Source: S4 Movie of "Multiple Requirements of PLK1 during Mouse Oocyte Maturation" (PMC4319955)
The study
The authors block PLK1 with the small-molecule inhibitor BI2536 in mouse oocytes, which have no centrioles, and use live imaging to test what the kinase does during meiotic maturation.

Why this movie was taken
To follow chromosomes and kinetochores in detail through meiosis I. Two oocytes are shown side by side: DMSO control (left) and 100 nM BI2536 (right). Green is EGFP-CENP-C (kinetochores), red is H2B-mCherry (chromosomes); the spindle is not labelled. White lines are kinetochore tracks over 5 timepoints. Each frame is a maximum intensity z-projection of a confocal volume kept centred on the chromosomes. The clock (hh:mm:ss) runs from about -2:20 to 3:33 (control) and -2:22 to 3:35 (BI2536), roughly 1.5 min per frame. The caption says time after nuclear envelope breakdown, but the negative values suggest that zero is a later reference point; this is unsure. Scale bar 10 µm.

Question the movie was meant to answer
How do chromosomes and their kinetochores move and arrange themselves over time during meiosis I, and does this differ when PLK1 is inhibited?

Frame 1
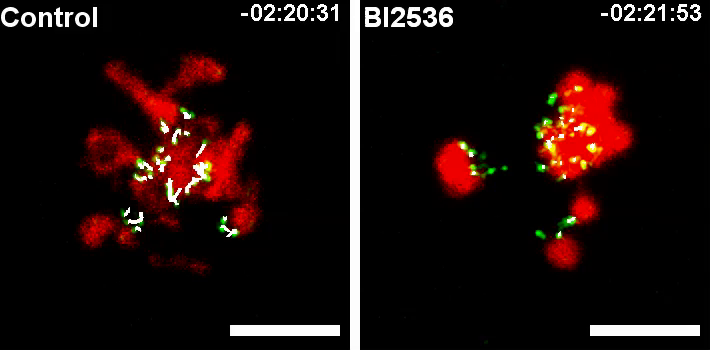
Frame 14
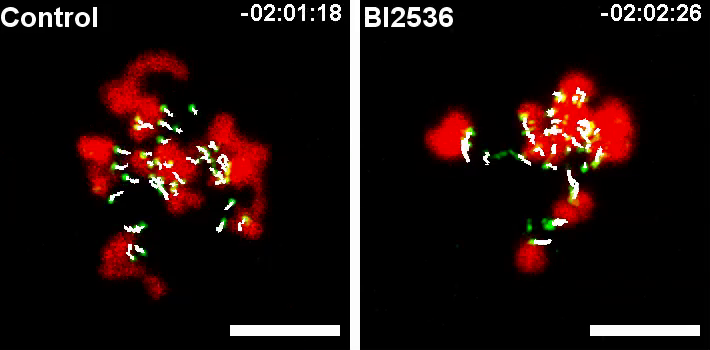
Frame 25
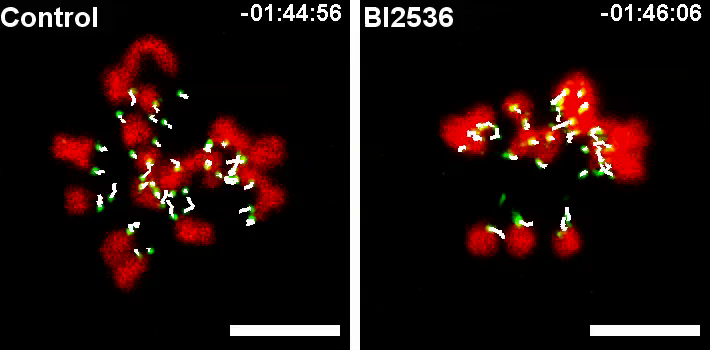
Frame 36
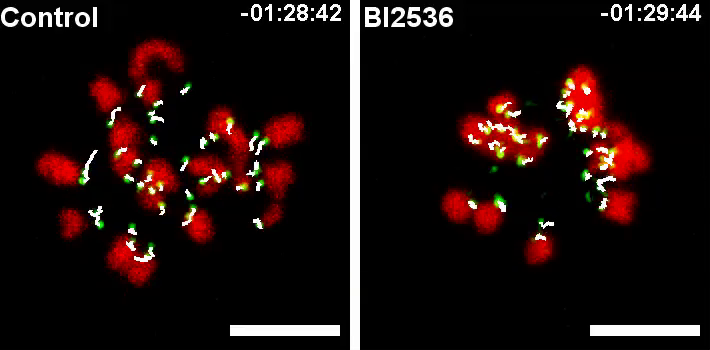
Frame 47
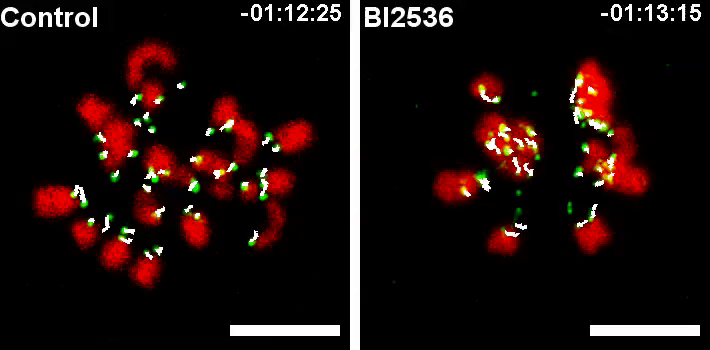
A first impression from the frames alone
Faint CENP-C extensions reach away from chromatin without PLK1 activity, before any bipolar axis exists. Seen: from the first frame, weak and often elongated CENP-C signals lie between the left mass and the main clump. Later they lie above the lower bodies, roughly in line with a brighter focus on the chromosome. The control shows no comparable set. Known: in somatic cells, PLK1 inhibition has been linked to weakened centromeres that unravel under spindle pulling. Inference: oocyte centromeres may deform in the same way, and one-sided pulling would be enough because no bipolar spindle is apparent yet. Out-of-focus kinetochores, or CENP-C left on microtubules, could look similar.

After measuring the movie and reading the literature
Stray kinetochore-protein signals in one PLK1-blocked oocyte
In one mouse egg cell with the kinase PLK1 blocked, a few faint, often elongated bits of the kinetochore protein CENP-C sit outside the chromosomes for about 1.5 to 2 hours early in meiosis and are gone around the time the chromosomes form a ring, while the one control cell beside it shows almost none; what they are was not tested.

The tests that would identify these structures (centromeric DNA, CENP-A, microtubules, nocodazole or monastrol, more oocytes) cannot be run on this movie. The finding rests on one inhibited and one control oocyte.

Mouse oocyte kinetochores normally appear as compact dots, two per bivalent in meiosis I. In the PLK1-inhibited oocyte, extra faint CENP-C signals lie beyond the chromosomes early on. The simplest measure, CENP-C area away from H2B, does not separate the cells, because control kinetochores also stand off their chromatin. The authors' tracks gave a better test: green objects off chromatin without a track. There are about two per frame in the inhibited oocyte in frames 4-60, and 0 to 0.1 in the control. They decline after frame 64 and are near zero around the prometaphase belt. At the middle threshold they occur in 55 of 57 frames against 3 of 57; the contrast weakens but survives at the highest threshold. The observation is therefore confirmed in one cell.

Shape favours stretching. Long axes point toward the nearest chromatin (median 18 degrees), although there is no inward bias. A beaded trail comes to bridge the left mass and main clump as their gap closes from about 5 to under 1 µm. One faint body stays about 3.3 µm from a bivalent that also has two track ends. Its co-motion is hardly more specific than with a distant group, so tethering is unproven. H2B in the objects is very low.

The mechanism is open. In human RPE1 cells PLK1 inhibition produces centromere threads, but mostly after metaphase, and monopolar attachment is not sufficient. This speaks against the reader's step that one-sided pulling would be enough. In oocytes without PLK1 activity, a microtubule ball abuts clumped chromosomes early, so one-sided force is plausible, but it was not imaged in this cell. Missed weak kinetochores are a serious rival: some untracked spots also lie on chromatin. Links left from prophase clusters and CENP-C on microtubules also remain.

The source paper does not describe these signals. Figure 4 starts when they are nearly gone, and S5 turns kinetochores into spheres. Zero on the clock is belt formation.

I rate this a confirmed single-cell observation whose cause cannot be told from the movie, most likely an oocyte case of a known PLK1-loss centromere defect.

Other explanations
(a) Dim or deformed whole kinetochores that the tracker missed, about 25%. For: some untracked spots lie on chromatin in BI2536 frames 60-63, and the objects vanish by the time every peak is near a track (frames 120-122). Against: most are dim and elongated, and one sits beside two track ends.
(b) Unresolved links between neighbouring centromeres left from prophase clustering, about 15%. For: the trail bridges two chromatin masses until they join; individualization is delayed without PLK1. Against: very low H2B, while bulk centromeric heterochromatin should be H2B-rich (established knowledge); the lower bodies have a free end.
(c) EGFP-CENP-C, expressed from injected mRNA, on microtubules or in aggregates, about 10%. For: the region is probably microtubule-rich (inference). Against: few objects, axes toward chromatin, near absence in the control. Not excluded.
(d) Focus, projection, compression or noise, about 5%. Against: persistence and stability to threshold. Maximum projection can still make separate depths look joined.

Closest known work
Nearest, opened: PMC6599003 (human RPE1). Same: BI2536 leads to threads from centromeres, with kinetochore material pulled away but still linked. Differs: somatic; seen with PICH/BLM/RPA; mostly after metaphase; monopolar attachment not sufficient. Left as possibly new: CENP-C signals off chromatin in an oocyte, early, in 1 cell, identity unknown.
PMC4501430 (opened; mouse oocytes): same PLK1 inhibition, early monopole, clumped chromosomes, delayed individualization; no centromere imaging in the passages read.
PMC4319955 (source, opened): same data, extensions not described.
PMC8102010 (opened): oocyte AURKA; nothing relevant in the passages read.
PMC12373852, PMC6816413 (search results only): PLK1 and centromere protection in somatic cells.
Recalled leads, searched for and not returned, so untested: Lera et al. on Plk1 and kinetochore-centromere architecture; Zielinska et al. on kinetochore fragmentation in aged eggs; Little and Jordan on PLK1 in oocytes. Any of these could reduce the novelty.

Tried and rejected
CENP-C area away from chromatin did not separate the cells and was later higher in the control. No frame is free of tracks, so an unobstructed count of 40 kinetochores was impossible. Peak counts in sparsely tracked frames gave no reliable total and showed untracked spots on chromatin. Co-motion of the third body is not clearly above shared movement. Tracking two other bodies failed (1 and 3 points). No inward bias.

